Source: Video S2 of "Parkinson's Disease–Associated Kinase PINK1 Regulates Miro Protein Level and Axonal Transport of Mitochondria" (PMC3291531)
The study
The authors change the levels of PINK1, of Miro (a mitochondrial outer membrane GTPase that helps link mitochondria to kinesin motors) and of fission/fusion proteins in Drosophila, and examine mitochondria in muscle and neurons; further tests use cultured mammalian cells.

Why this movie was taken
It is one of a set comparing genotypes; this one is PINK1 overexpression. A segmental nerve near the ventral ganglion was filmed in a live, anaesthetised male third-instar larva raised at 29°C. Mitochondrially targeted GFP (green), driven in motor neurons by OK6-Gal4, marks mitochondria. Before filming, a central stretch about 61.5 µm long was photobleached for 30 s so that labelled mitochondria entering from either side could be followed. Single panel, laser-scanning microscope, 2 s per frame for 300 s; field about 98 µm wide, scale bar 10 µm. The ventral ganglion lies to the right; leftward movement is anterograde, rightward is retrograde.

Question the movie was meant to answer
How do mitochondria in these axons move, in each direction, and what lengths are they, when PINK1 is overexpressed?

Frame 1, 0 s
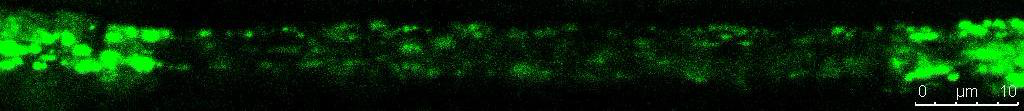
This segmental nerve is a bundle of axons, and the motor axons among them, labelled by mitochondrially targeted GFP, carry mitochondria between cell bodies in the ventral ganglion and distant muscle synapses. Axonal microtubules point their plus ends away from the cell body, so kinesin-1, coupled through Milton and Miro, hauls mitochondria outward, while dynein brings them back. At any moment many axonal mitochondria are normally parked, supplying ATP and buffering calcium locally. PINK1 is a kinase that marks damaged mitochondria, and work in other cells links it with Parkin to the removal of Miro. Excess PINK1 might therefore loosen mitochondria from their motors, and it could also alter their length through fission and fusion; the movie tests both.

The axons are still populated with mitochondria along the bleached stretch, seen as dim, scattered bodies: bleaching removed most of their fluorescence, not the organelles. The unbleached mitochondria on both flanks crowd together as rounded to short, elongated bright bodies, but saturation and overlap between neighbouring axons make their lengths unreliable. No bright mitochondrion is clearly deep inside the bleached stretch yet. Bright ones entering from the ganglion side will report anterograde transport, and those entering from the distal side retrograde transport. One frame cannot show which are moving.

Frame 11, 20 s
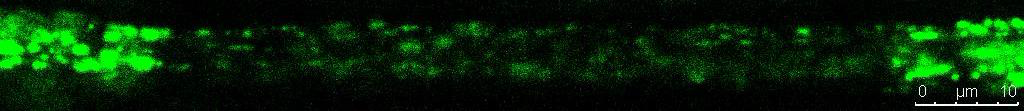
Both motor systems work from the start with PINK1 overexpressed, but few mitochondria use them: most bright and dim bodies hold position for the whole interval, so the resident population looks largely docked. Near the ganglion-side edge of the bleached stretch, kinesin carries a short, bright mitochondrion about 3 µm distally, at roughly 0.15-0.2 µm/s. Two bodies lie there at 4 s and one at 6 s; they may have overlapped or fused.

Nearer the distal edge, a thin, dim mitochondrion about 2 µm long, probably a bleached resident, also runs anterogradely, covering about 4 µm by 16 s before pausing.

Dynein probably drives the opposite traffic. A very faint mitochondrion, a little over 1 µm long, leaves the distal border by about 4 s and travels roughly 7 µm toward the ganglion by 20 s, with a pause at 14-18 s. Such stops fit motors that engage and release.

In the unbleached ganglion-side flank, one small body separates from another between 10 and 14 s and shifts nearly 2 µm retrogradely. This could be fission, or two overlapping mitochondria parting.

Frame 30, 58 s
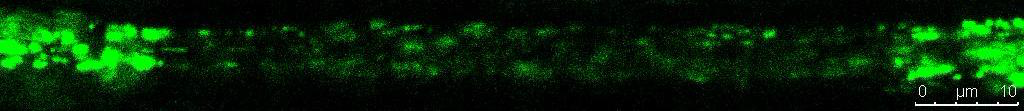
Kinesin-driven transport continues in a small minority, while nearly all other mitochondria stay put. The thin, dim mitochondrion near the distal edge barely moves until about 32 s, then covers about 6 µm anterogradely with a pause at 46-52 s, staying roughly 2 µm long. A second thin one follows several micrometres behind, perhaps in the same axon.

Near the ganglion-side edge, a smaller body separates from the bright mitochondrion at 22-24 s. It runs about 8 µm distally by 58 s, pausing at 30 and 40-44 s and passing over a stationary resident at 52-56 s. The bright one follows only about 3 µm, mostly at 32-40 s. Their separation may be fission, or overlapping bodies parting. Farther back, a dim mitochondrion leaves the ganglion-side flank from about 32 s and advances 3-4 µm.

Dynein works too. The faint retrograde traveller runs about 5 µm more by 28 s, then mostly pauses. A second one leaves the distal border at 46 s and covers about 6 µm by 58 s, near 0.5 µm/s. Excess PINK1 thus has not disabled either motor; whether the docked majority is uncoupled cannot be told from this movie alone.

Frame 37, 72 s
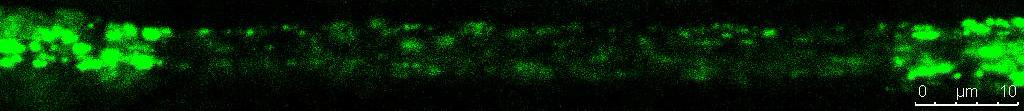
Dynein-driven transport is now clear: the second faint traveller keeps running toward the ganglion, covering about 6 µm between 58 and 72 s at roughly 0.4 µm/s. It can still be followed at the end of the interval, about 1 µm long. Its brightness is well below that of the saturated flank, so it may be a small mitochondrion or one only partly in focus. The first faint traveller, well ahead of it, makes another few micrometres before stopping at about 66 s.

Kinesin-driven movement also continues. Ahead of the bright mitochondrion near the ganglion-side edge, the small body runs about 2.5-3 µm distally at near 0.2 µm/s, while the bright one stays parked and ends 8-9 µm behind it. The two behave independently, so they are not held together as one organelle. The dim entrant from the ganglion-side flank advances almost 3 µm more. The thin anterograde mitochondrion near the distal edge reaches the bright flank by about 68 s, where its neighbours mask it.

Most residents hold position, so both motor systems work among a docked majority.

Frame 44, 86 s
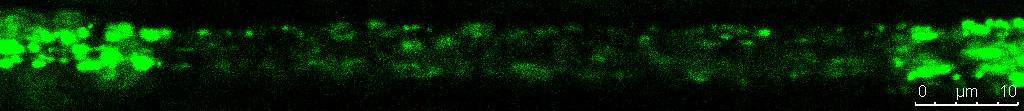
Dynein-driven transport shows best in the unbleached distal flank. A rounded bright mitochondrion slides over a larger, stationary one and comes out on its ganglion side, covering roughly 2.5 µm; a gap opens by 86 s. Because it approached from one side and left by the other, this is more likely passing, perhaps in a neighbouring axon, than fission, though brief contact cannot be excluded. A smaller body probably passes another parked mitochondrion in the same direction, but its path is hidden midway.

Inside the bleached stretch, the two faint retrograde travellers alternate stops and runs. The first stays parked until about 82 s, then makes nearly 3 µm by 86 s, over 0.6 µm/s. The second gains about 3 µm, mostly before 82 s.

Kinesin keeps the small body ahead of the bright mitochondrion moving distally, about 3.5 µm at roughly 0.25 µm/s. The bright one itself stays parked until about 84 s and advances perhaps 0.5 µm. Two dim mitochondria that came from the ganglion-side flank creep anterogradely along one line. Most residents remain in place.

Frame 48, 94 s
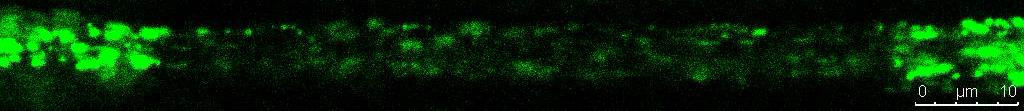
Dynein probably drives a short retrograde run in the unbleached distal flank. A rounded mitochondrion, a little over 1 µm across, moves about 1.3 µm toward the ganglion by 92 s, fastest in the first 2 s, then slips back about 0.3 µm. On the way it passes a tiny parked body. The two merge in outline at 88-90 s, separate at 92 s and touch again at 94 s, so this is probably overlap rather than fusion and fission.

The longer retrograde movement is inside the bleached stretch, where the first faint traveller covers about 4 µm, mostly before 92 s, and the second about 2.5 µm.

Near the ganglion-side edge, the bright mitochondrion keeps creeping anterogradely, about 0.5 µm in 8 s, as if kinesin were pulling only intermittently or against an anchor. The small body that left it behind does not share this restraint: it runs about 2 µm distally at roughly 0.25 µm/s. The dim pair behind them also advances distally. Neighbours under the same excess of PINK1 can thus be parked or mobile, and the docked majority persists.

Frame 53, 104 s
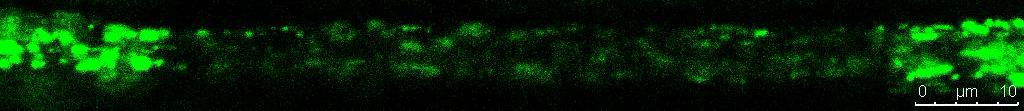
Dynein probably carries both faint travellers in the bleached stretch into their fastest shared interval: each covers about 7 µm toward the ganglion in 10 s, near 0.7 µm/s. They run about 12 µm apart, so several mitochondria can be hauled far at once.

In the unbleached distal flank, the rounded mitochondrion makes another retrograde run. It waits until 96 s beside the tiny body, moves to meet the distal end of a larger parked mitochondrion by 98 s, and by 102-104 s a bulge grows from the larger one's ganglion-facing side. The rounded one is probably passing over or under it, about 3 µm in all. They have not separated yet, so fusion remains possible. The tiny body stays where it was, which supports overlap as the reason the two had merged in outline.

Kinesin keeps working too: the small body well ahead of the parked bright mitochondrion advances about 2 µm distally, and the dim pair from the ganglion-side flank continues. Most other residents hold position, so movement is sustained in a minority rather than shared by all.

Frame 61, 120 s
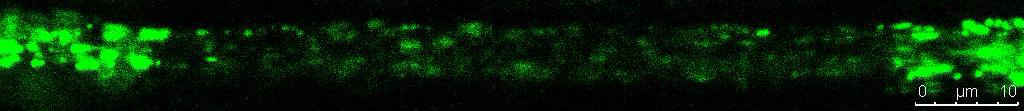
Motors now bring mitochondria to both borders of the bleached stretch. Dynein probably drives two entries from the distal flank. A compact mitochondrion about 1 µm long separates by 110 s and runs toward the ganglion, covering nearly 4 µm by 120 s at about 0.4 µm/s; the tiny body it leaves behind stays parked. A smaller, dimmer one beside it leaves the flank at about 112 s and covers 4 µm or more by 120 s, accelerating past it.

Deeper in the stretch, the two faint retrograde travellers each cover about 7-8 µm, near 0.5 µm/s.

In the ganglion-side flank, kinesin probably carries an elongated mitochondrion, roughly 1.5-2 µm long, anterogradely. It slides alongside a stationary cluster, slows at about 110-114 s, then emerges distally by 118 s, where it pauses after nearly 4 µm. The cluster regains its earlier two-lobed outline, so this looks like passing rather than fusion. The small body far ahead of the bright mitochondrion also advances about 2.5 µm.

Travellers keep roughly their lengths, and nearly all residents stay docked, so excess PINK1 leaves competent motors acting on a minority.

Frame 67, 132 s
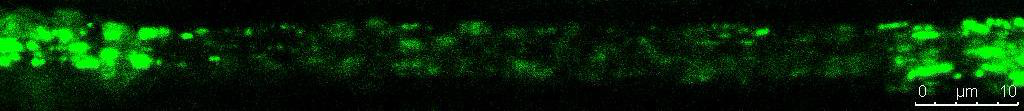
Dynein probably drives at least four retrograde travellers in this interval. A bright mitochondrion about 1 µm long projects from the ganglion-facing end of a parked one at 124 s, is clear of it by 126 s and advances about 2 µm by 130 s to touch a dim resident. By 132 s it has backed off by about 0.6 µm while its neighbours stay still, so this is real movement: kinesin may have gained control, or a tether recoiled. The resident is unmoved, so the contact was not lasting fusion. The emergence could be fission or an overlapping mitochondrion leaving.

The small, dim entrant overtakes the compact one, covers about 6-7 µm by 128 s, near 0.8 µm/s, and then pauses. The compact one gains about 0.4 µm and parks. Deeper in the stretch, the two faint travellers add about 5.5 and 3 µm.

At the ganglion-side border, the elongated mitochondrion resumes a short anterograde advance, around 1 µm. Its outline joins a small body ahead, so its apparent lengthening may be overlap or fusion. The dim pair and the small leading body keep moving distally. Most residents remain docked.

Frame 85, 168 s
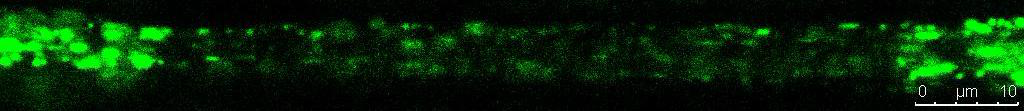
Dynein carries the bright short mitochondrion deep into the bleached stretch. After backing away from a dim resident near the distal border it reverses again, passes it and travels about 12-13 µm toward the ganglion. It averages about 0.6 µm/s to 138 s, slows to roughly 0.1 µm/s over 144-150 s, speeds up again, then parks from about 162 s. The residents it passes stay put and it remains about 1 µm long, so these contacts were not lasting fusions.

The two faint travellers are farther along: the first adds about 10 µm and the second about 11 µm, nearing the ganglion side. The compact mitochondrion near the distal border instead slips back about 1 µm at 132-134 s and stays within that range.

At the ganglion-side border, kinesin probably carries the elongated mitochondrion nearly 4 µm anterogradely. It leaves behind a small stationary body at about the position of the one it had seemed to join, and is again about 1.8 µm long, so its earlier lengthening was probably overlap, although fission cannot be excluded. The small leading body runs about 6 µm distally in mid-stretch. Most other mitochondria stay docked.

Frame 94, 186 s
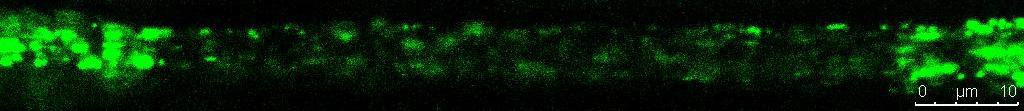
Dynein carries several mitochondria toward the ganglion. In the distal flank one creeps up to a parked mitochondrion until about 180 s, then crosses it and reaches the next cluster by 186 s, at roughly 0.7 µm/s. The parked mitochondrion briefly appears twice as long at 184 s, then regains its outline, so this was probably passing rather than fusion. A second, small mitochondrion leaves the distal border at about 174-176 s and covers 7-8 µm to a resident it overlaps at 186 s, averaging 0.6 µm/s. The bright traveller, which had looked parked, makes another 2.5 µm or so by 176 s, then stops. Near the ganglion side, the two faint travellers add about 4 and 3 µm.

Kinesin is more than creeping. The small leading body covers about 3.5 µm distally in mid-stretch, and a new, dim mitochondrion leaves the ganglion-side flank from about 176 s, advancing nearly 2 µm. The elongated mitochondrion advances about 2 µm and the bright one ahead of it about 1 µm. Neighbours thus move at very different rates, while most residents stay docked.

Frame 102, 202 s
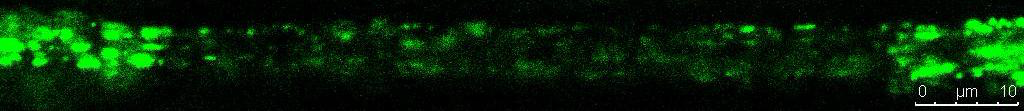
Dynein brings the first faint traveller to the ganglion-side flank by about 195 s. It had left the distal border in the film's first seconds, so it probably crossed the whole bleached stretch, roughly 70 µm, at a mean near 0.35 µm/s with pauses. The second runs about 6.5 µm to 196 s, then moves about 2 µm back by 202 s; a reversal this long suggests kinesin took over, though recoil is possible.

The small mitochondrion overlapping a resident at 186 s emerges at 188 s and runs on at roughly 0.75 µm/s. It reaches the parked bright traveller at 196-198 s and their outlines coincide, so overlap or fusion is open. In the distal flank, a thin mitochondrion about 1.8 µm long leaves the parked cluster by 192 s, covers about 3.5 µm and slips between two large mitochondria that keep their positions, which looks like passing.

Kinesin moves the elongated mitochondrion about 3 µm distally, near 0.2 µm/s. The dim entrant behind it covers about 4 µm, but the bright one ahead less than 1 µm. Most residents stay docked.

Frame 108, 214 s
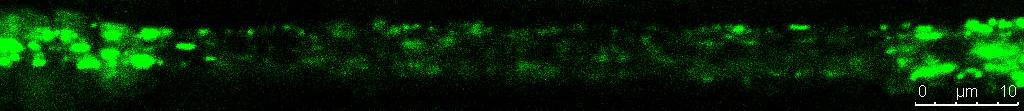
Dynein restarts the bright traveller parked deep in the bleached stretch. At 204 s a body of similar brightness leaves its place and runs about 4.5 µm toward the ganglion by 214 s. Nothing bright remains behind and no second body separates, so the small mitochondrion that had just reached it may have fused, may be travelling with it, or may have left focus.

At the distal border, the thin mitochondrion that had slipped between two large parked ones enters the bleached stretch. It slips back about 0.4 µm by 204 s, then runs about 3.5 µm at roughly 0.2-0.35 µm/s, and nearly 0.6 µm/s in the last 2 s. It measures about 1.9 µm, close to its earlier length, and its large neighbours keep their shapes, which favours passing over fusion. The second faint traveller, after its reversal, heads toward the ganglion again, nearly 5 µm.

Kinesin's effort weakens in the elongated mitochondrion, which advances about 1 µm anterogradely by 212 s, then slips back nearly half of that; the dim entrant behind it adds about 2 µm. Nearly all other mitochondria remain docked.

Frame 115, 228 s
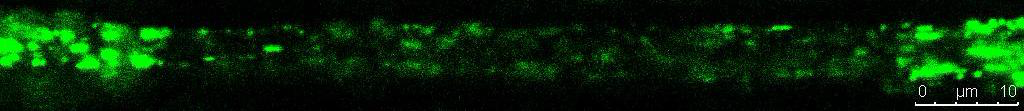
Dynein probably drives the fastest retrograde run so far. The thin mitochondrion that had just cleared the distal flank travels about 8.5 µm toward the ganglion, but unevenly: roughly 0.25 µm/s to 218 s, 0.5 µm/s by 220 s, near 1.2 µm/s over 220-224 s, then back to about 0.25 µm/s by 228 s. More engaged dynein, less opposing kinesin or a freer stretch of microtubule could explain the burst. It remains about 1.8 µm long and passes close to a small parked body that does not move. The bright traveller deeper in the stretch adds about 3 µm.

Near the ganglion side, the second faint traveller meets the dim anterograde entrant at about 222-226 s; they pass through one outline and part in their original directions, the entrant covering about 4 µm. Opposed motors thus work side by side, perhaps in neighbouring axons.

Kinesin probably reverses the elongated mitochondrion's earlier slip: it advances nearly 2 µm distally, mostly at 218-224 s, then pauses. The bright one ahead creeps under 1 µm. A faint body probably enters anterogradely behind them. Most residents stay docked.

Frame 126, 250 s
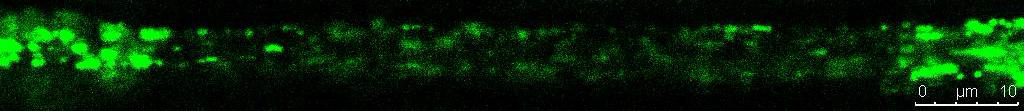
Dynein's thin fast traveller of the last interval parks beside the same residents for all 22 s, so its burst was followed by docking or disengagement. Others keep going. The bright traveller in mid-stretch covers about 10 µm toward the ganglion, and the second faint one reaches the ganglion-side flank by about 242 s. It entered from the distal border at 46 s, so it probably crossed the stretch in under 200 s despite a reversal.

In the distal flank, a small mitochondrion reaches a large parked one by 240 s and projects from its ganglion side at 246 s; the parked one regains its outline by 250 s, favouring passing over fusion. Another small body clears the distal border at 242 s and probably reaches the small resident ahead, whose outline is longer from 246 s; overlap or fusion is possible.

Near the ganglion, kinesin carries the faint entrant about 4 µm distally: it creeps until 240 s, runs at about 0.45 µm/s, then stalls from 246 s. The elongated mitochondrion ahead pauses until 236 s, then advances 1-1.5 µm, its length unchanged. Most residents remain docked.

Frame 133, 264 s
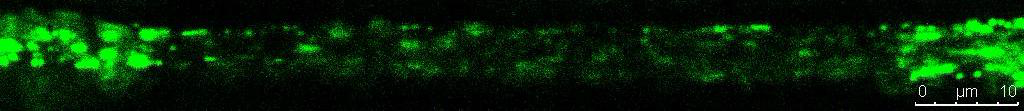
Dynein drives the longest fast run here: a small mitochondrion in the middle of the bleached stretch travels nearly 12 µm toward the ganglion, averaging about 0.8 µm/s and slowing after 262 s. It is probably the bright traveller that entered from the distal side and restarted at 204 s, now dimmer and about 0.9 µm long, rather than a bleached resident.

The thin mitochondrion near the distal side ends its long pause. After 256 s it moves nearly 4 µm retrogradely, accelerating to about 0.8 µm/s and staying about 1.8 µm long, so its docking was reversible. The body that had lengthened a resident's outline separates by 254 s and continues about 5 µm retrogradely, while the resident stays put; overlap thus fits better than lasting fusion. Another thin mitochondrion clears the distal flank by 260 s and meets a small resident; overlap or fusion is open.

Kinesin works more slowly. The faint entrant creeps about 1.6 µm distally and stalls by 260 s, a dim one farther along covers about 3 µm, and the elongated mitochondrion ahead stays parked. Most residents remain docked.

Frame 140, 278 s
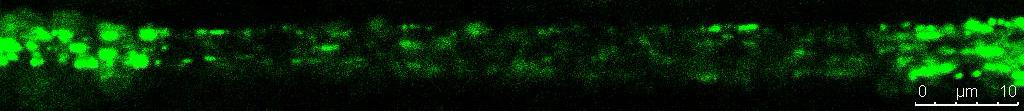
Dynein keeps winning on the distal side, now against interruptions. The thin mitochondrion that burst forward in the last interval covers about 1.1 µm toward the ganglion in the first 2 s, slows to about 0.1 µm/s, lurches again by 276 s, then slips back roughly 0.5 µm. Residents beside it hold still, so opposing kinesin or recoil from a tether could explain the slip; its length stays near 1.8 µm.

Nearer the distal flank, the other thin mitochondrion separates slightly from the small resident it had met at 264 s, then crosses it from 268 s and comes out on its ganglion side by 278 s. The resident remains behind, so the contact was probably overlap, not lasting fusion. From about 268 s another small mitochondrion leaves the flank and moves about 3 µm retrogradely by 278 s. The mid-stretch runner, by contrast, mostly parks.

On the ganglion side, kinesin moves the elongated mitochondrion about 1 µm distally, mostly after 276 s. The faint entrant gains about 1 µm, then gives back half. Most residents remain docked.

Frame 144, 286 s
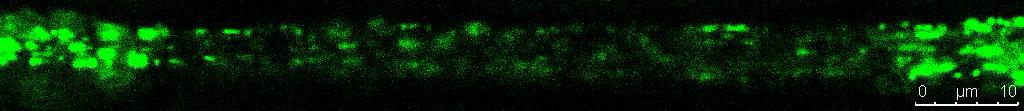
Dynein resumes pulling the thin mitochondrion in the bleached stretch, so the backward slip that ended the last interval was brief. It moves about 1.6 µm toward the ganglion, picking up from roughly 0.15 to 0.3 µm/s by 282 s and then slowing again, far below its earlier bursts. It stays about 1.7-1.8 µm long. Nearer the distal border, the other thin mitochondrion, which had just crossed a small resident, holds still until 284 s, then jumps about 1.3 µm in the same direction, as if its dynein re-engaged abruptly.

Kinesin is active too. Just inside the distal border, the small mitochondrion that had entered since 268 s turns round and moves about 1.5 µm anterogradely by 284 s, suggesting a switch of motor. Near the ganglion, the elongated one waits until about 280 s, then advances about 1 µm distally, closing on the nearly parked bright one ahead without touching it. Behind it a small body clears the ganglion-side flank and runs about 2 µm distally. Neighbours thus travel in opposite directions, while most residents remain docked.

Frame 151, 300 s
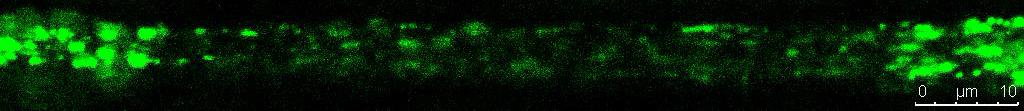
Kinesin speeds up on the ganglion side. The elongated mitochondrion, creeping or pausing for much of its course, runs about 4 µm distally at roughly 0.3 µm/s, and its outline meets that of the parked bright one by 292 s. Their joint outline is about 2 µm long at 296 s, then about 3 µm as its tip emerges ahead. This suggests one sliding past the other, but they have not separated, so fusion stays possible. A dim mitochondrion nearby advances about 3 µm in the same direction. Farther back, a small body moves nearly 2 µm anterogradely, and another edges about 1 µm out of the ganglion-side flank.

Near the distal border, dynein probably moves the thin mitochondrion that had just jumped nearly 2 µm more toward the ganglion, slowing to a near stop by 298 s. The small one that had turned round there backs up to the flank by about 292 s, then heads toward the ganglion again, over 2 µm.

Most residents end the film docked. With PINK1 in excess, short mitochondria still travel both ways in halting runs; whether fewer move than normal requires the control.

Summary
Motor axons move mitochondria outward with kinesin and back with dynein, while parking most of them locally. With PINK1 overexpressed, both directions persisted from the first seconds, but most mitochondria stayed docked for all 300 s. Two faint retrograde travellers entered from the distal border at about 4 and 46 s. Both probably crossed the whole bleached stretch, about 70 µm, reaching the ganglion-side flank near 195 and 242 s. From about 110 s, brighter mitochondria repeatedly left the distal flank. One covered about 12 µm by 168 s, parked, restarted at 204 s and ran nearly 12 µm more at 250-264 s; a thin one burst to about 1.2 µm/s at 220-224 s. Anterograde traffic was slower but also sustained: a small body crept and ran about 33 µm by 200 s, a dim pair went over 30 µm, and others entered from the ganglion side throughout. Travellers alternated runs, stalls and backward slips. Most contacts ended in separation, favouring passing over lasting fusion. The motors therefore still work; what holds the majority is not visible, and reduced Miro coupling is only one possibility.

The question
The movie answers partly. Anterograde mitochondria averaged about 0.1-0.2 µm/s including pauses, with runs to about 0.45 µm/s or a little more. Retrograde ones averaged about 0.35-0.5 µm/s including pauses, with runs of 0.5-0.8 µm/s and a peak near 1.2 µm/s. Isolated travellers were mostly about 1-2 µm long and kept their lengths; the longer joint outline at 300 s may be overlap. Lengths in the crowded flanks are unreliable. In the wild-type movie of the same set, motion is about three times stronger anterogradely than retrogradely; here the two are nearly equal (about 1.2 to 1), and the PINK1-RNAi movie is again strongly anterograde. That fits PINK1 restraining outward transport, but with one larva each, and differences in brightness and bleaching, it is not proof. Counts and lengths from more larvae are needed.

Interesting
1. Retrograde travellers were faster than anterograde ones throughout, and the directional balance was less anterograde than in wild type. Slow outward movement also occurs in wild type, so the balance, not the slow speed, is the likelier effect of PINK1. Excess PINK1 might weaken kinesin coupling more than dynein coupling, or damaged mitochondria might be returning. Confidence in the asymmetry is moderate; in its cause, low. Kymographs from control and Miro-rescued larvae, with a membrane-potential reporter, would test both.

2. Mitochondria repeatedly met without lasting fusion (168, 186, 278 s), and a retrograde and an anterograde one passed at 222-226 s. Two meetings stay unresolved: a small mitochondrion reached a parked one at 196-198 s and only one body left, and the pair at 292-300 s. The passing ones may lie in neighbouring axons, or fusion may be suppressed. I am fairly confident about the separations, not about the reason. Photoactivating matrix GFP in single labelled axons would reveal content exchange, and Marf (mitofusin) or Drp1 changes would test dependence.

3. Travellers slipped back about 0.4-0.6 µm while neighbours held still (132, 204, 278 s), and some reversed by about 2 µm (196-202 s, 278-292 s). Opposing motors or elastic tethers could cause the short slips; the longer reversals fit a switch of motor better. Confidence that they are real is moderate; their mechanism is a guess. Faster imaging with partial kinesin or dynein knockdown, or with syntaphilin-like or actin anchors disrupted, could separate these.

